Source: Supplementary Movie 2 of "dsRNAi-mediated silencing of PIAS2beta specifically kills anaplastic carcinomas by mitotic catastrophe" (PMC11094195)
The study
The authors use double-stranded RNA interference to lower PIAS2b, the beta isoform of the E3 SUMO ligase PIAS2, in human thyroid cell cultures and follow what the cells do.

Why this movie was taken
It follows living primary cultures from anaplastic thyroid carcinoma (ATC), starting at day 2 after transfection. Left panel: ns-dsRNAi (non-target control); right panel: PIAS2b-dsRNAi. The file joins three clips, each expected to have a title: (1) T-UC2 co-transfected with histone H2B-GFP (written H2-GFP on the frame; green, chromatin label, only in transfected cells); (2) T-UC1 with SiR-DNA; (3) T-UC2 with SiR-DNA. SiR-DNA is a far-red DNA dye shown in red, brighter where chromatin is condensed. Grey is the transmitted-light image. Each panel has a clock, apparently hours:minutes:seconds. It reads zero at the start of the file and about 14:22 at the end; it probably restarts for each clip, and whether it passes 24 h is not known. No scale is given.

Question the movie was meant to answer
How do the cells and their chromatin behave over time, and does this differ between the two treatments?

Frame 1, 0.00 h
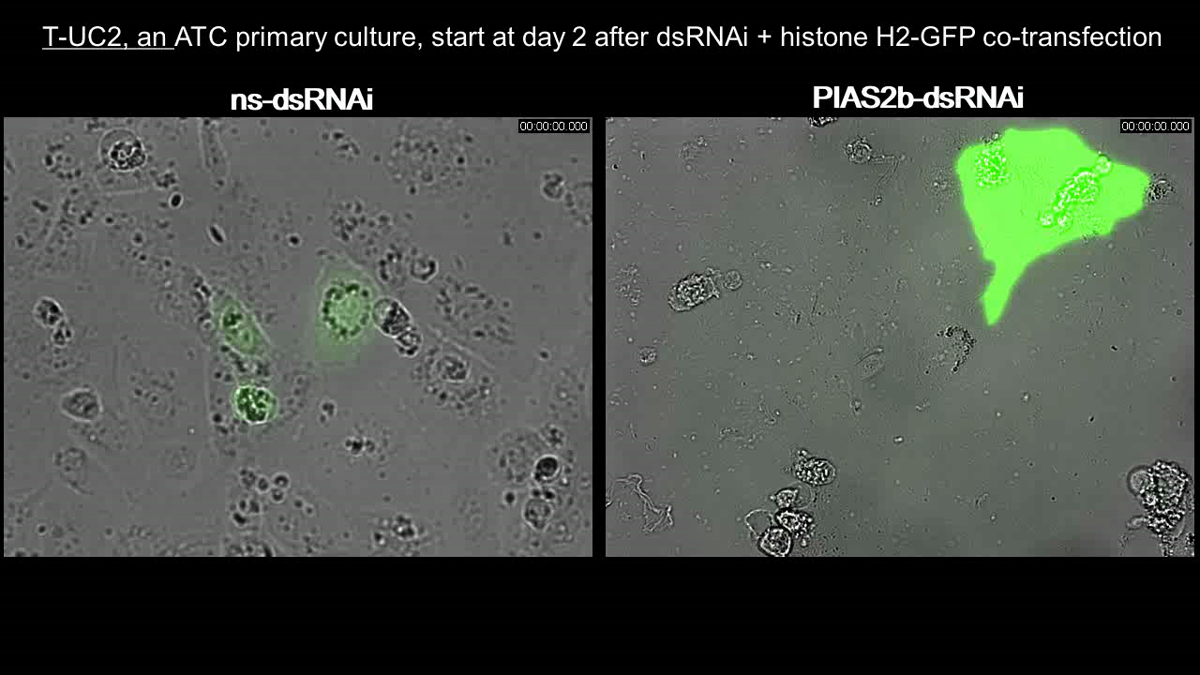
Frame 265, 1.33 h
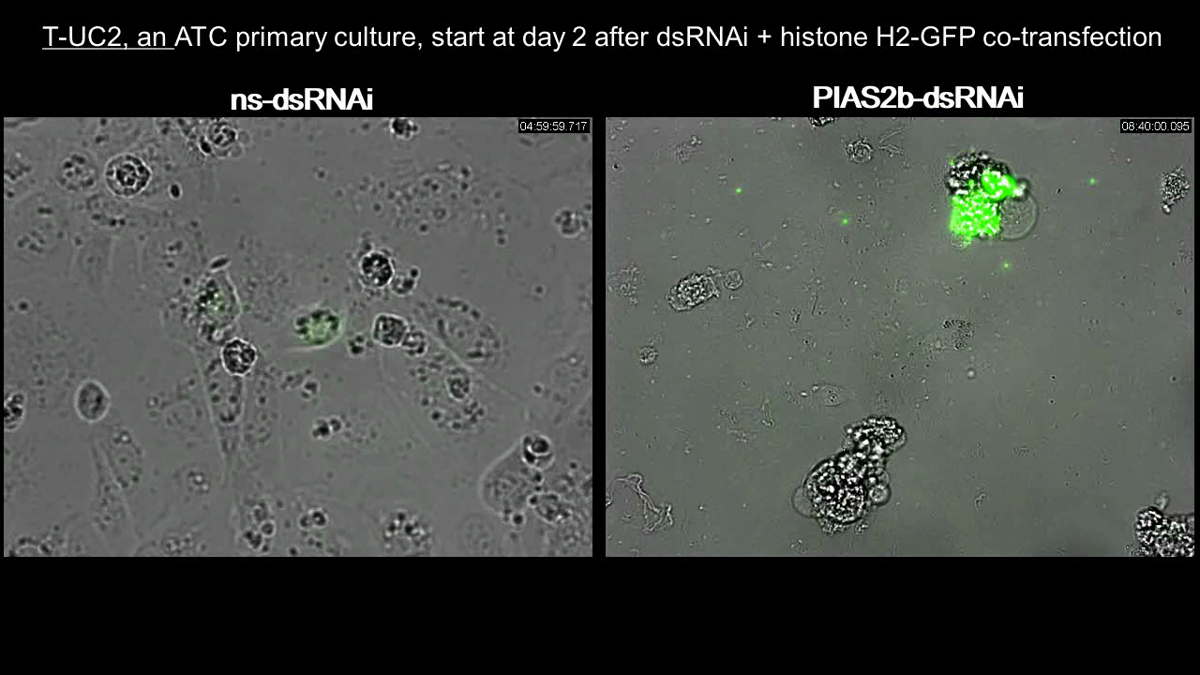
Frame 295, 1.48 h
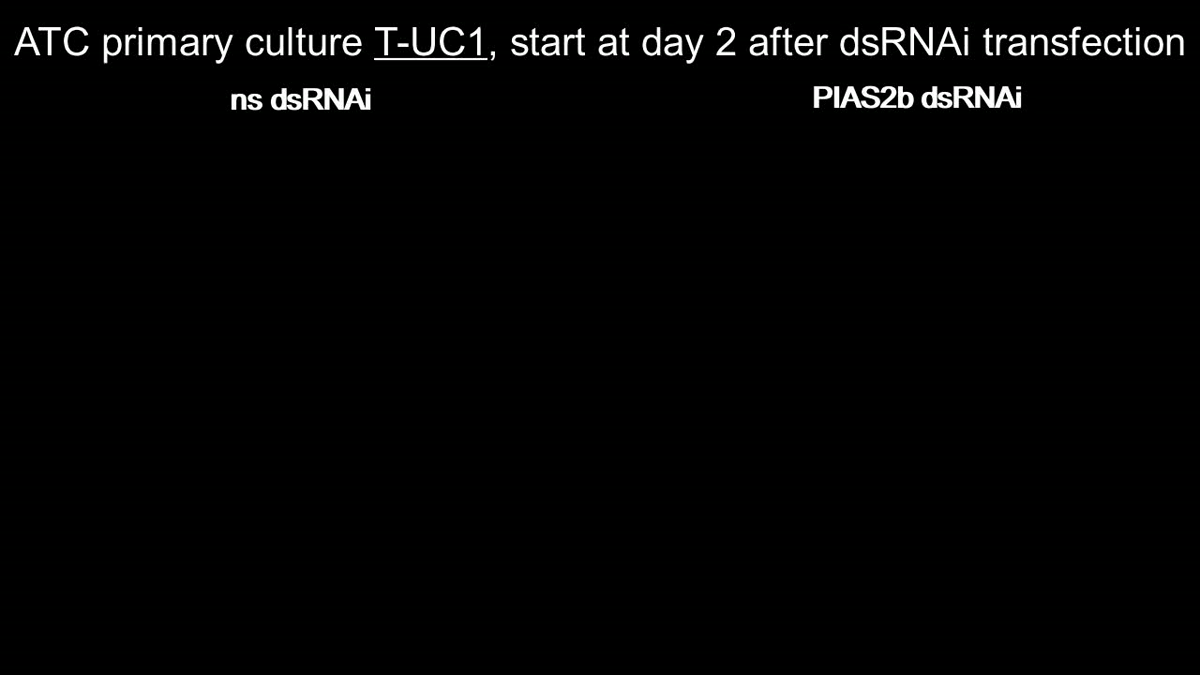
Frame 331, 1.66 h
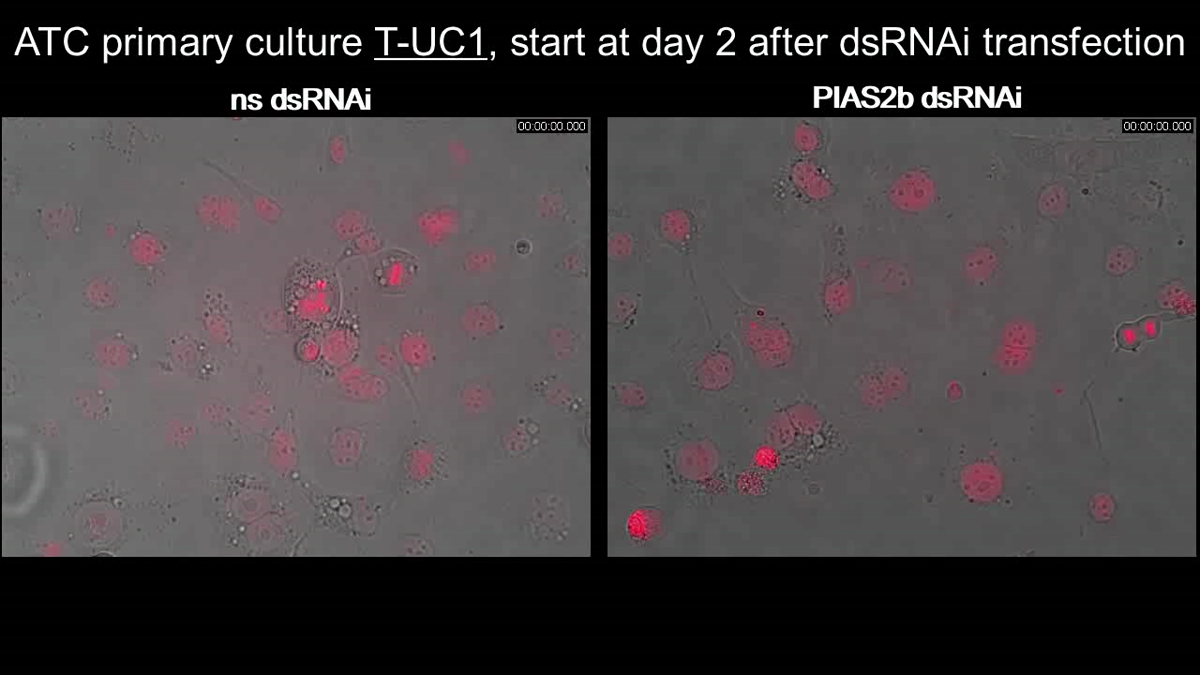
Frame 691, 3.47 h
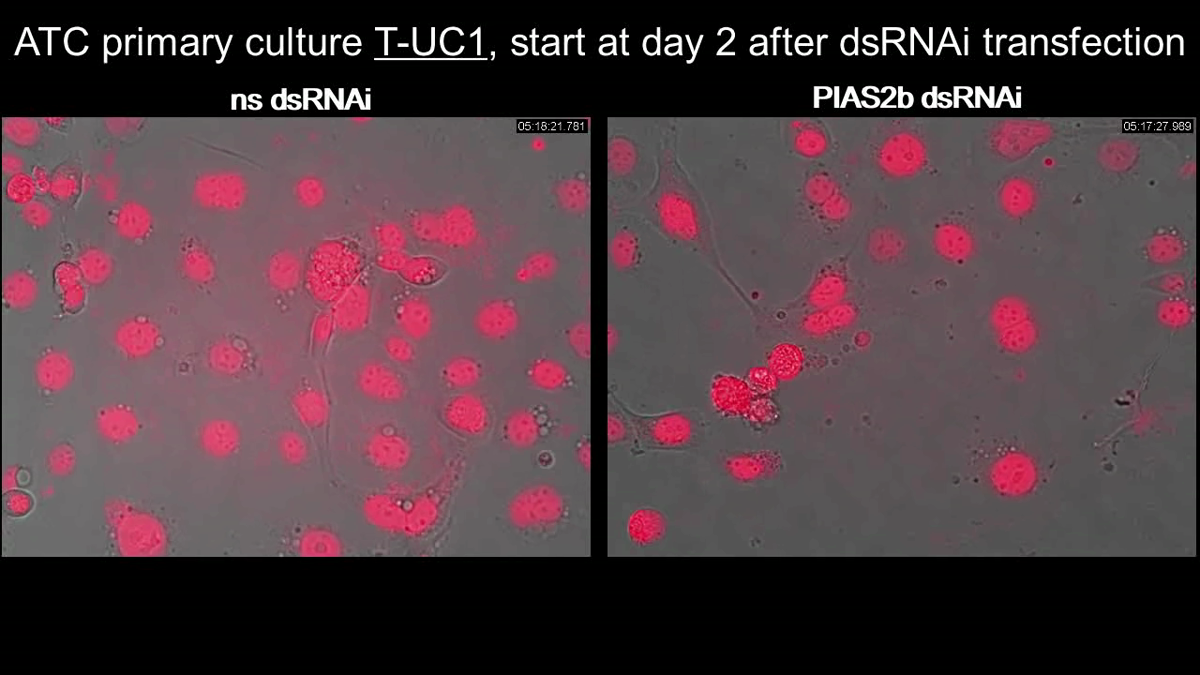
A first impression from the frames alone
The one dividing knockdown cell may leave mitosis unusually slowly: a daughter stays round with compact, bright chromatin for about 3.5 h. Seen: the pair is in telophase at clock 0. One daughter is still a smooth sphere with a compact, bright, irregular chromatin mass at about 1 h 10, 2 h 20 and 3 h 31 min, and is described as flat with a nucleolus-spotted nucleus only by about 5 h. Control T-UC2 daughters lose their compact chromatin within about an hour, and the T-UC1 control pair flattens sooner. Inference: if this is the same cell, reduced PIAS2b may delay decondensation, envelope reassembly or respreading even in a cell that segregates its chromosomes. Known: deSUMOylation and SUMO turnover take part in mitotic exit in other systems. The notes used this division only as proof that the block is incomplete, and its slow exit was not weighed. Cautions: one cell, near the field edge, unknown knockdown level, possible SiR-DNA stress.

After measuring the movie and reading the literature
One daughter cell was slow to flatten
In one division in a PIAS2b-depleted tumour culture a daughter cell stayed round for about four hours, but its chromatin started expanding as fast as in control daughters and one control daughter also stayed round for hours, so a single cell gives no good reason to link the delay to PIAS2b.

The tests that would decide this cannot be run here: knockdown level in this cell, nuclear envelope or import, z-depth, and more than one depleted T-UC1 daughter. One count favours the first reader: the depleted daughter stays round for about 4.0 h, longer than all 5 timed control daughters (0.6 to 2.5 h). With one cell, that ranking would arise by chance 1 time in 6.

The cell itself is real and is the telophase daughter throughout. It is a sphere to about 3 h 58, oval, then a spindle at 4 h 33, and thin with a spotted nucleus by about 5 h. Its sister leaves the field.

The claim of persistent mitotic chromatin is not borne out. The chromatin patch grows 1.6-fold by 0.44 h and reaches about 80% of its rise by 1.8 h, all inside a still-round cell. A control daughter in the centre pair also grows 1.6-fold, by about 1 h. When the depleted cell finally flattens, its nucleus widens and dims; the long-round control daughter does the same. In 2 of 2 such cells, then, compactness goes with roundness. That geometry causes this is inferred. Against it, the depleted nucleus stays about as bright at 3.5 h as at the start, and brighter relative to its neighbours (1.3-1.4) than control daughters (0.87-1.2). Dye loading makes brightness hard to read, and completed decondensation is not shown.

The controls are not uniformly fast. In one division, one daughter flattens by 1.3-1.8 h while its sister is round or oval for 2.5 h and flat only near 4.3 h. A second control pair stays round for at least 3.5 h, but its division is unseen and it is not counted. In Movie 1, 2 of 2 depleted CAL-62 divisions that were followed spread in about 1 h. A bright rounded pair in the depleted T-UC2 panel shows no telophase and was excluded.

Ordinary variation in re-spreading, perhaps of a small cell type, is the best reading (about 72%); its cause is untested. The first reader's refutation test is only partly met, since no counted control daughter is round for a full 4 h.

The source paper counts fates and shows that a minority of depleted T-UC1 cells complete mitosis, but it does not time exit. The nearest opened work is the ULP-4 exit delay in worm embryos, a different lesion and readout. One slow-spreading cell is all that is left.

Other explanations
1. PIAS2b loss slows re-spreading or the last step of nuclear expansion in escapers. For: longest of 6 timed T-UC1 daughters; brightness persists; the paper finds PIAS2b between daughters to telophase and back on chromatin afterwards. Against: n = 1, knockdown unmeasured, early expansion not slowed, 0 of 2 CAL-62 divisions. About 10%.
2. Different, small cell type. For: the whole round cell is about as small as neighbouring nuclei and the supplement describes different populations in T-UC cultures. Against: no marker. About 10%.
3. SiR-DNA plus light. For: 0.1 uM SiR-DNA used; abstracts report nanomolar, light-dependent harm. Against: both panels get it. About 6% as main cause.
4. Identity swap or splice. Against: continuous track. About 2%.

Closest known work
Nearest opened: PMC4268692: in C. elegans embryos, loss of the SUMO protease ULP-4 lengthens anaphase onset to decondensation. Same: SUMO pathway and exit timing. Differs: loss of deSUMOylation, worm embryo, direct timing; the passages read give no exit delay for the PIAS orthologue GEI-17. PMC11094195 (source, opened): same movie, fates only. PMC7614879 (opened): respreading speed after mitosis depends on Ras, contractility and retraction fibres; does not report hours-long sister differences in the passages read. PMC10509460 (opened, search words found nothing; abstract used) and PMC5962532 (abstract): SiR-DNA effects. PMC8445599 (abstract): RepoMan SUMOylation in late telophase and lamin A. PMC11897408 (abstract): eIF4A and decondensation. The PIAS2 mitosis search gave only the source paper as direct. Left as new: nothing beyond one unexplained slow-spreading cell.

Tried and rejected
Identity swap (continuous track). Splice or freeze. Saturation. Brightness as a condensation clock (dye loading raises neighbours). Intensity CV (uninformative). Automatic tracking of the centre control pair failed from a wrong seed, so that pair's curve in the a check plot is invalid; repeated with hand seeds. Bottom-edge control pair (division unseen). Large control cell round for more than 4 h (no division seen). T-UC2 depleted pair (no telophase seen; the automatic numbers for it in a check did not print). Not possible here: sister daughter, knockdown level, lamin or import, z-depth.

